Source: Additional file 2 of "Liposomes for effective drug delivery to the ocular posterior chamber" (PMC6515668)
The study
The authors prepare liposomes carrying two plant-derived drugs, berberine hydrochloride and chrysophanol, with or without a coating of the dendrimer PAMAM G3.0, and test them as eye-drop carriers in cultured cells, rabbits and rats.

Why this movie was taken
It is one of three movies, one per formulation (drug suspension, uncoated liposomes, coated liposomes), of cultured human corneal epithelial cells (HCECs). This one is captioned as the uncoated compound liposomes. Because neither drug fluoresces, the methods say coumarin was loaded as the fluorescent tracer; green is presumably coumarin, over a grey transmitted-light image. Single panel, live-cell imaging analyzer; printed scale bar 300 µm, field 1.70 x 1.27 mm. No clock is printed. The text mentions photographing within 1 h and also a 24 h incubation, so the exact timing and frame interval are unclear.

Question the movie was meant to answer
Does the green tracer signal associated with the cells change over the recording when it is given in uncoated liposomes, and if so, how?

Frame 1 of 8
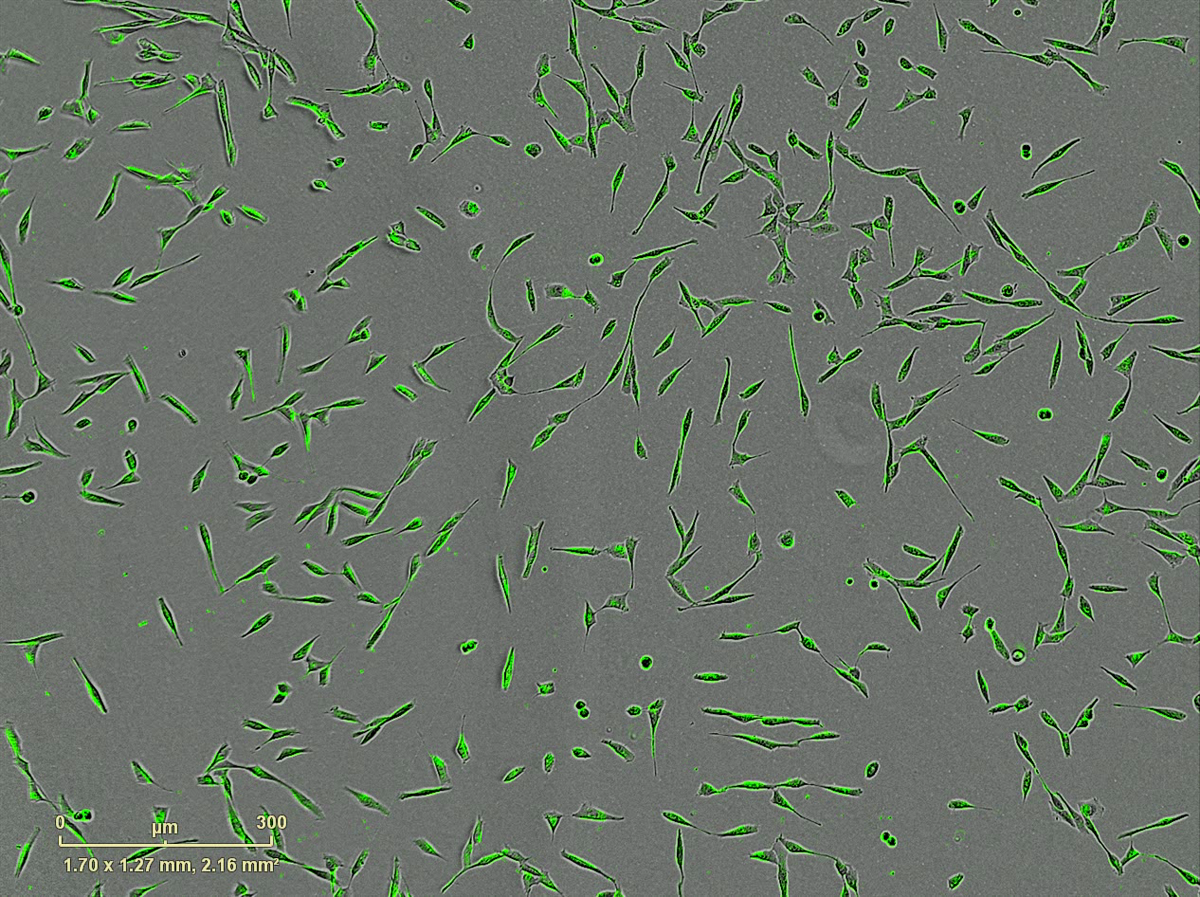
These human corneal epithelial cells have already acquired coumarin when the recording opens: nearly every cell carries the tracer, while the medium between them is dark apart from scattered specks, possibly liposome clumps or shed cell material. Loading therefore began before this frame, or was fast, and its onset is not recorded.

In the eye, corneal epithelium forms a stratified sheet sealed by tight junctions, the main barrier an eye drop must cross. Here the cells are sparse, mostly spindle-shaped and drawn into thin processes, touching only in short chains, so much of their surface is exposed and the movie tests association with individual cells rather than passage through a barrier. A minority are compact or round, and at least five tight two-lobed pairs are already present, so some cells had probably divided just before recording, though loosely attached or dying cells could look similar.

In other cells, liposomes bind the plasma membrane and enter largely by endocytosis, and some fuse with it. A lipophilic dye can also leave its carrier: coumarin 6 moved readily from polymer particles into lipid within an hour (PMC8399891). The signal therefore reports tracer, not necessarily intact liposomes. Berberine itself fluoresces green under 488 nm light in other human cells (PMC6045596), so it may add to the signal. Tracer fills much of many cell bodies, but this magnification cannot separate surface-bound from internalised dye.

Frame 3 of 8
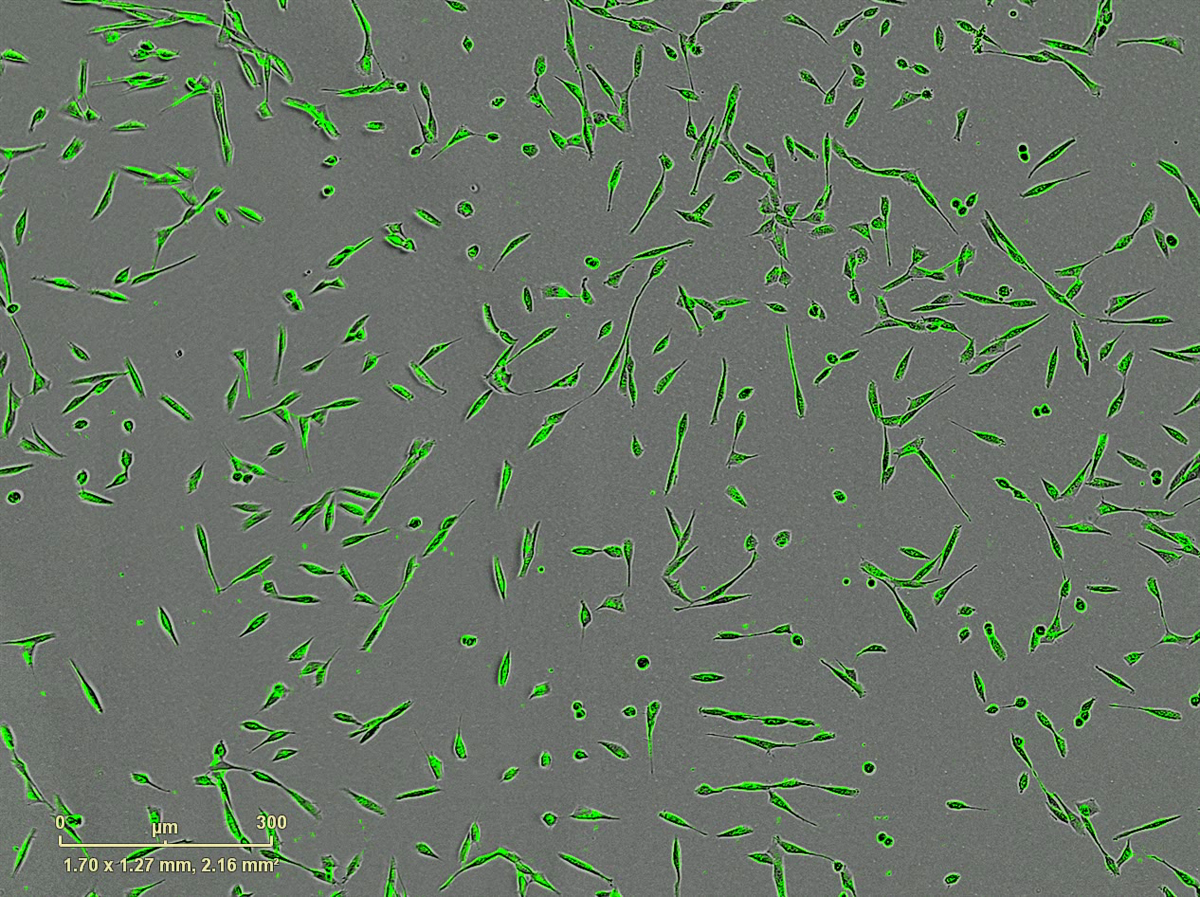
The cells take up more coumarin over this interval, the main event here. Isolated cells whose outlines barely change gain about 39% in displayed signal (median), and almost all of them brighten, so rounding cannot explain the rise. Most of it comes in the first half of the interval, while the medium stays dark. Continued transfer from liposomes, by endocytosis or by dye passing directly into membranes, would explain it. Specks lying between the cells brighten by less, about 17%, so a change in image intensity may contribute but probably does not account for all of it.

Many cells also pull in their processes. Two cells joined by a long curved process have separated, two neighbours low in the field have lost a thin link, and several angular or spindle-shaped cells are now compact. Among isolated cells that could be followed, 26 of 128 shorten by more than 15% and only 6 lengthen that much. Such retraction usually reflects actomyosin contraction with weakened adhesion, and motility or stress from drugs, carrier or culture conditions could cause it.

Division accounts for some round cells: one in the upper right of the field, smooth at first, has become two equal round bodies, both carrying tracer. Most cells hold their positions, so rounding alone does not show death.

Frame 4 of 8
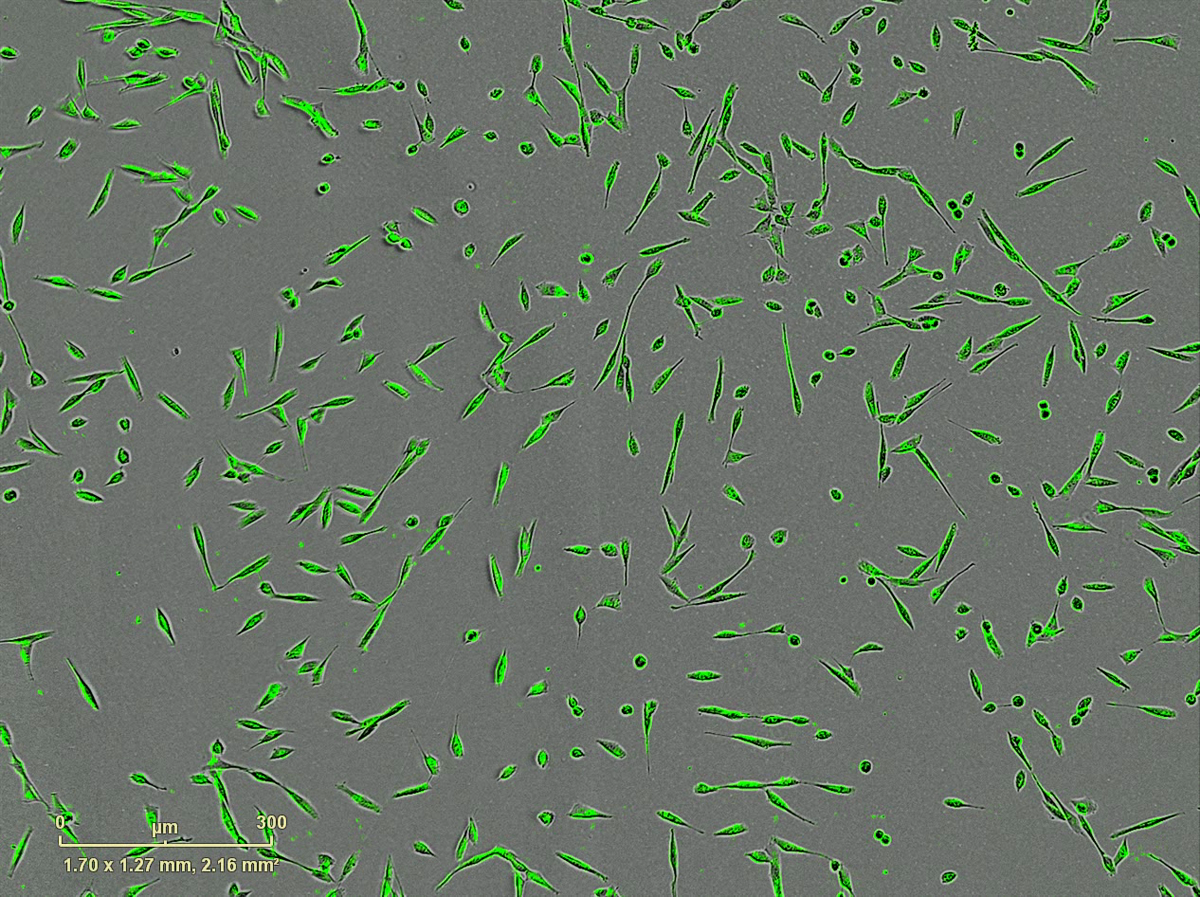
The cells are still gaining coumarin, but more slowly: in cells that keep their outline the displayed signal rises by about 6% (median), and roughly four in five brighten. Because these cells have not rounded, thickening does not explain the gain, though a small intensity change could. Slowing uptake fits a falling supply in the medium or cell membranes approaching balance with it.

The cells also keep withdrawing from one another. In the right half of the field a chain has come apart: two cells at one end have shortened into compact bodies, the slender cell beside them now lies free, and the thin link at its other end is gone. Nearby, another thin bridge has broken and a cell has left its cluster. Contraction that outpaces weakening adhesion would explain this, whether from motility or stress.

Other round cells are dividing. Near the right edge, one round cell beside a spindle-shaped neighbour has become a tight pair, as expected of cytokinesis. In the lower middle, the two halves of an earlier tight pair are drawing apart, and one has begun to lengthen, which is how daughters behave as they respread. Rounding is therefore a mixed response.

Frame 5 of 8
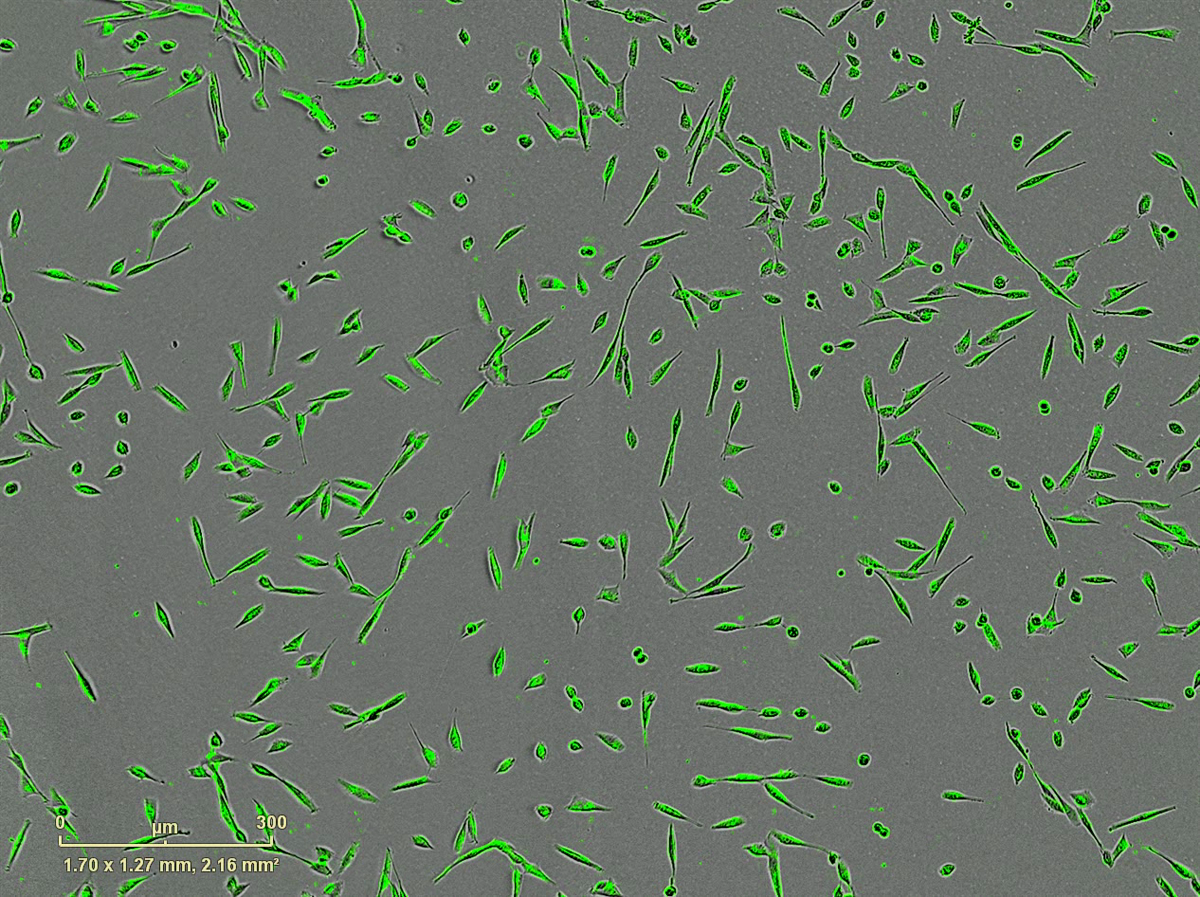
The cells are close to a tracer plateau: cells that keep their outline gain only about 3% (median), and about a third of them dim slightly, so uptake is now small or nearly matched by loss.

The widespread withdrawal has slowed, and shape changes run both ways: as many isolated cells lengthen as shorten. One slender cell near the top of the field shortens, while an angular cell near the centre-left draws out into a spindle. This mix fits ordinary remodelling of actin and adhesions better than a progressive collapse, although mild stress remains possible and a few links still break.

Cells that have divided are recovering. In the upper right of the field, two daughters of a recent division, round in the previous frame, begin to lengthen and put out short tips; a pair in the lower middle lengthens further. Such respreading makes division much likelier than apoptotic fragmentation for these pairs. A new one forms in the lower middle, where an isolated round cell becomes two equal lobes. Another isolated pair, in the upper middle, only looks newly split: it already had two lobes earlier and has probably turned. Both halves of these pairs carry tracer, as expected if a dividing cell shares its dye between daughters.

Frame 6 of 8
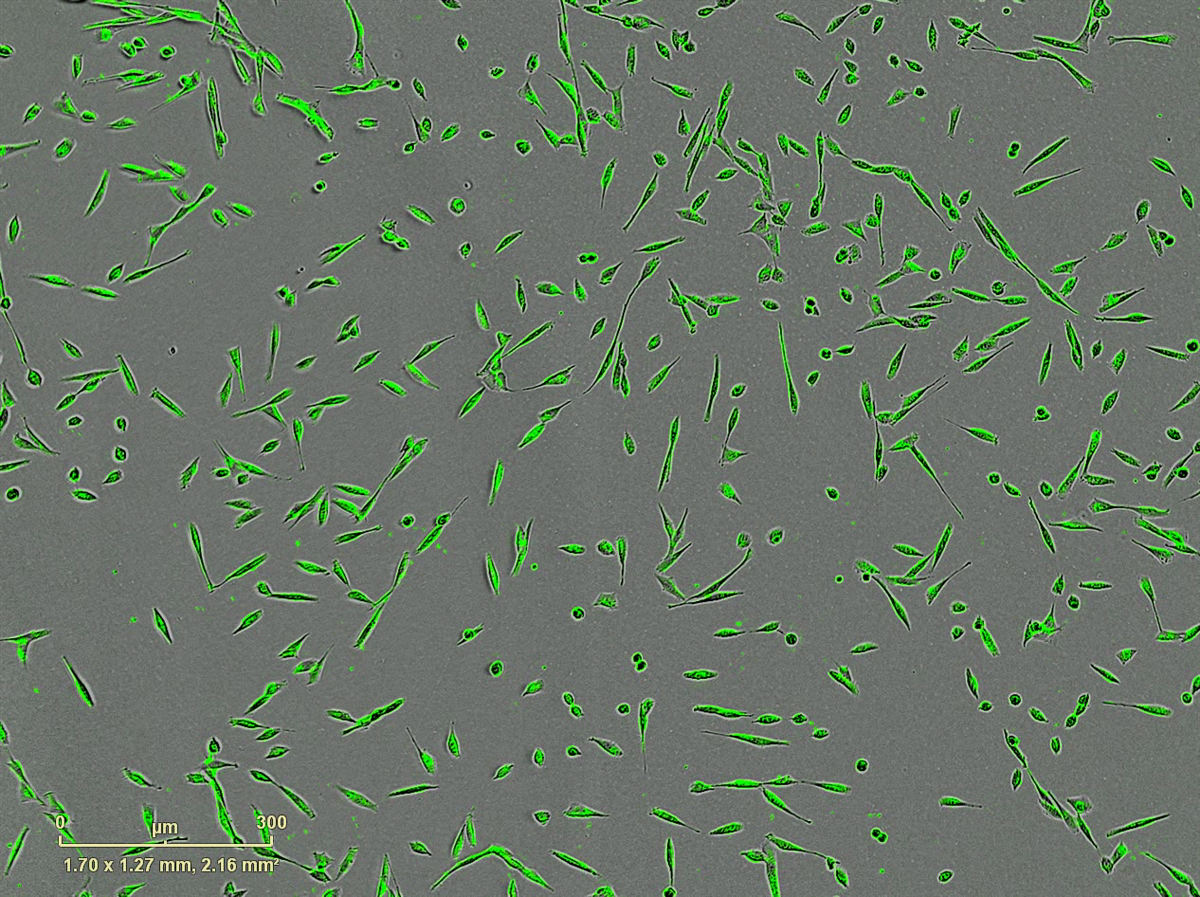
The cells now hold their coumarin at a plateau: in those that keep their outline the median displayed signal is unchanged, with as many dimming as brightening, and the medium stays dark. Uptake and loss are therefore in balance, or both have become slow.

Several cells that divided earlier go on respreading. In the upper right, the two daughters of one pair now taper at their outer ends. At the right of the field, a pair that had stayed round and tight begins to open: one member flattens and pushes out a point while its partner stays round. Daughters returning to the attached shape argue against apoptotic fragmentation in these pairs. A second tight pair on the right simply turns, so its two lobes lie side by side to view again; its lobes are not new. The pair formed over the previous interval in the lower middle remains compact.

In the lower middle, two cells have shortened from spindles to near-round bodies, either entering mitosis or losing adhesion. Most other cells keep their shapes and contacts, so the early retraction has not spread into general detachment. Tracer-loaded cells remain largely attached, and some proliferate.

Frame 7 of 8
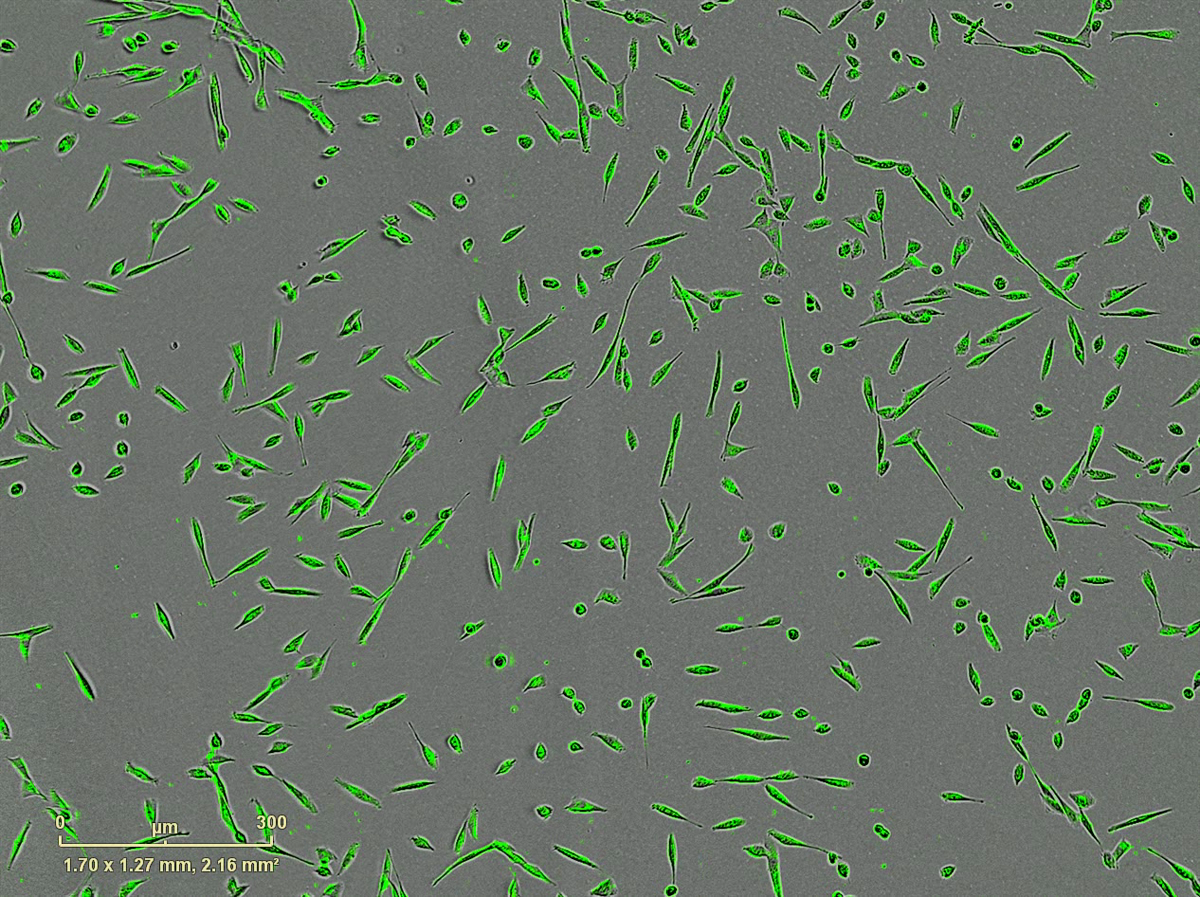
The cells have settled into a near-steady state, holding their coumarin while only a few change shape. The median signal in cells that keep their outline is unchanged and the medium stays dark. Division halves the dye each daughter inherits but leaves the total across the field alone, so it would not by itself lower the overall signal.

The daughters in the upper right are now two spindle-shaped cells joined end to end, which completes a visible sequence from round cell to tight pair to respread cells and makes division the best reading there. Other pairs are slower: at the right of the field one member keeps spreading while its partner stays round.

In the upper left-centre, a wedge-shaped cell pulls in its pointed end and becomes a smooth oval, through mitotic rounding or local loss of adhesion. To its left, a bent, elongated body now parts into two lobes with tapered outer ends. It did not round up first, so two overlapping cells sliding apart is likelier than a division.

About as many isolated cells lengthen as shorten, and most keep their processes and contacts, which further weakens the case for progressive, culture-wide detachment.

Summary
Sparse human corneal epithelial cells take up and then hold a lipophilic tracer, coumarin, offered in uncoated liposomes. In other cells, liposomes enter mainly by endocytosis, while such dyes can also pass directly into membranes. No clock is printed, so times are frame numbers; frame 8 repeats frame 7. By frame 1 nearly every cell already carried coumarin, so the onset of loading was missed. Cell signal then rose by about 39% from frame 1 to 3, more slowly to frame 5, and was flat from frame 5 to 7.

Cell shape changed too. From frames 1 to 4, many cells withdrew processes, shortened and broke contacts, probably through contraction and weakened adhesion. From frame 5 lengthening and shortening balanced, although a few links still broke. Several round cells divided: some became tight pairs, and in some pairs the daughters visibly respread. Most cells kept their tracer and roughly their positions, with no general detachment.

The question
Yes, as displayed: cell-associated coumarin rises and then levels off. In cells that barely change outline, median signal rises by about 39% from frame 1 to 3, 6% from 3 to 4 and 3% from 4 to 5, then does not change. Rounding does not explain this, since shape-stable cells were compared. Background is constant, but specks between cells also brighten (about 17% by frame 3), so part of the rise could be an intensity change. Loading before frame 1 and the frame interval are unknown, so the uptake rate is not measured. A plateau could mean saturation, exhausted supply, or balanced entry and loss. The movie cannot separate surface-bound from internalised tracer, or show delivery of either drug.

The rise is not peculiar to these liposomes. Over the same frames, background-corrected field signal rises about 1.5-fold here, 1.5-fold with coated liposomes and 2.7-fold with the drug suspension, which starts dimmer; all three level off. With one field each and unknown display scaling, this does not rank the formulations.

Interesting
1. Many cells retract early, then stabilise. From frame 1 to 3, of isolated cells that could be followed, 26 shorten and 6 lengthen by more than 15%; with coated liposomes the counts are 19 and 15, and with the suspension 6 and 8. One field each cannot show a carrier effect. Stress from carrier, light or handling, or ordinary remodelling, could cause it; berberine is also reported to inhibit actin polymerisation and microtubule assembly (PMC6045596). Untreated, empty-liposome, free-drug and coumarin-only controls, plus washout, would separate these.

2. Some two-lobed pairs respread into separate cells, so division continues in tracer-loaded cells; others stay round for the whole movie. The persistent pairs could be slow daughters, loosely attached cells or dying ones. Berberine arrests the cell cycle in some other human cells (PMC6045596), but an effect here is speculative. A far-red DNA label, a caspase reporter and a known frame interval would test this.

3. Berberine emits green light under 488 nm excitation in other human cells (PMC6045596), so the signal may not be coumarin alone. Drug-loaded liposomes without coumarin would show its share.

4. The cells are mainly spindle-shaped, whereas confluent corneal epithelium forms a cobblestone sheet. In another movie of the same paper, a much denser culture looks shorter and more closely packed, so low density is a plausible cause; partial mesenchymal change or a non-epithelial population remains possible. Staining for keratins 3 and 12, PAX6, E-cadherin and vimentin at several densities, with cell-line authentication, would help, since identity could affect uptake.

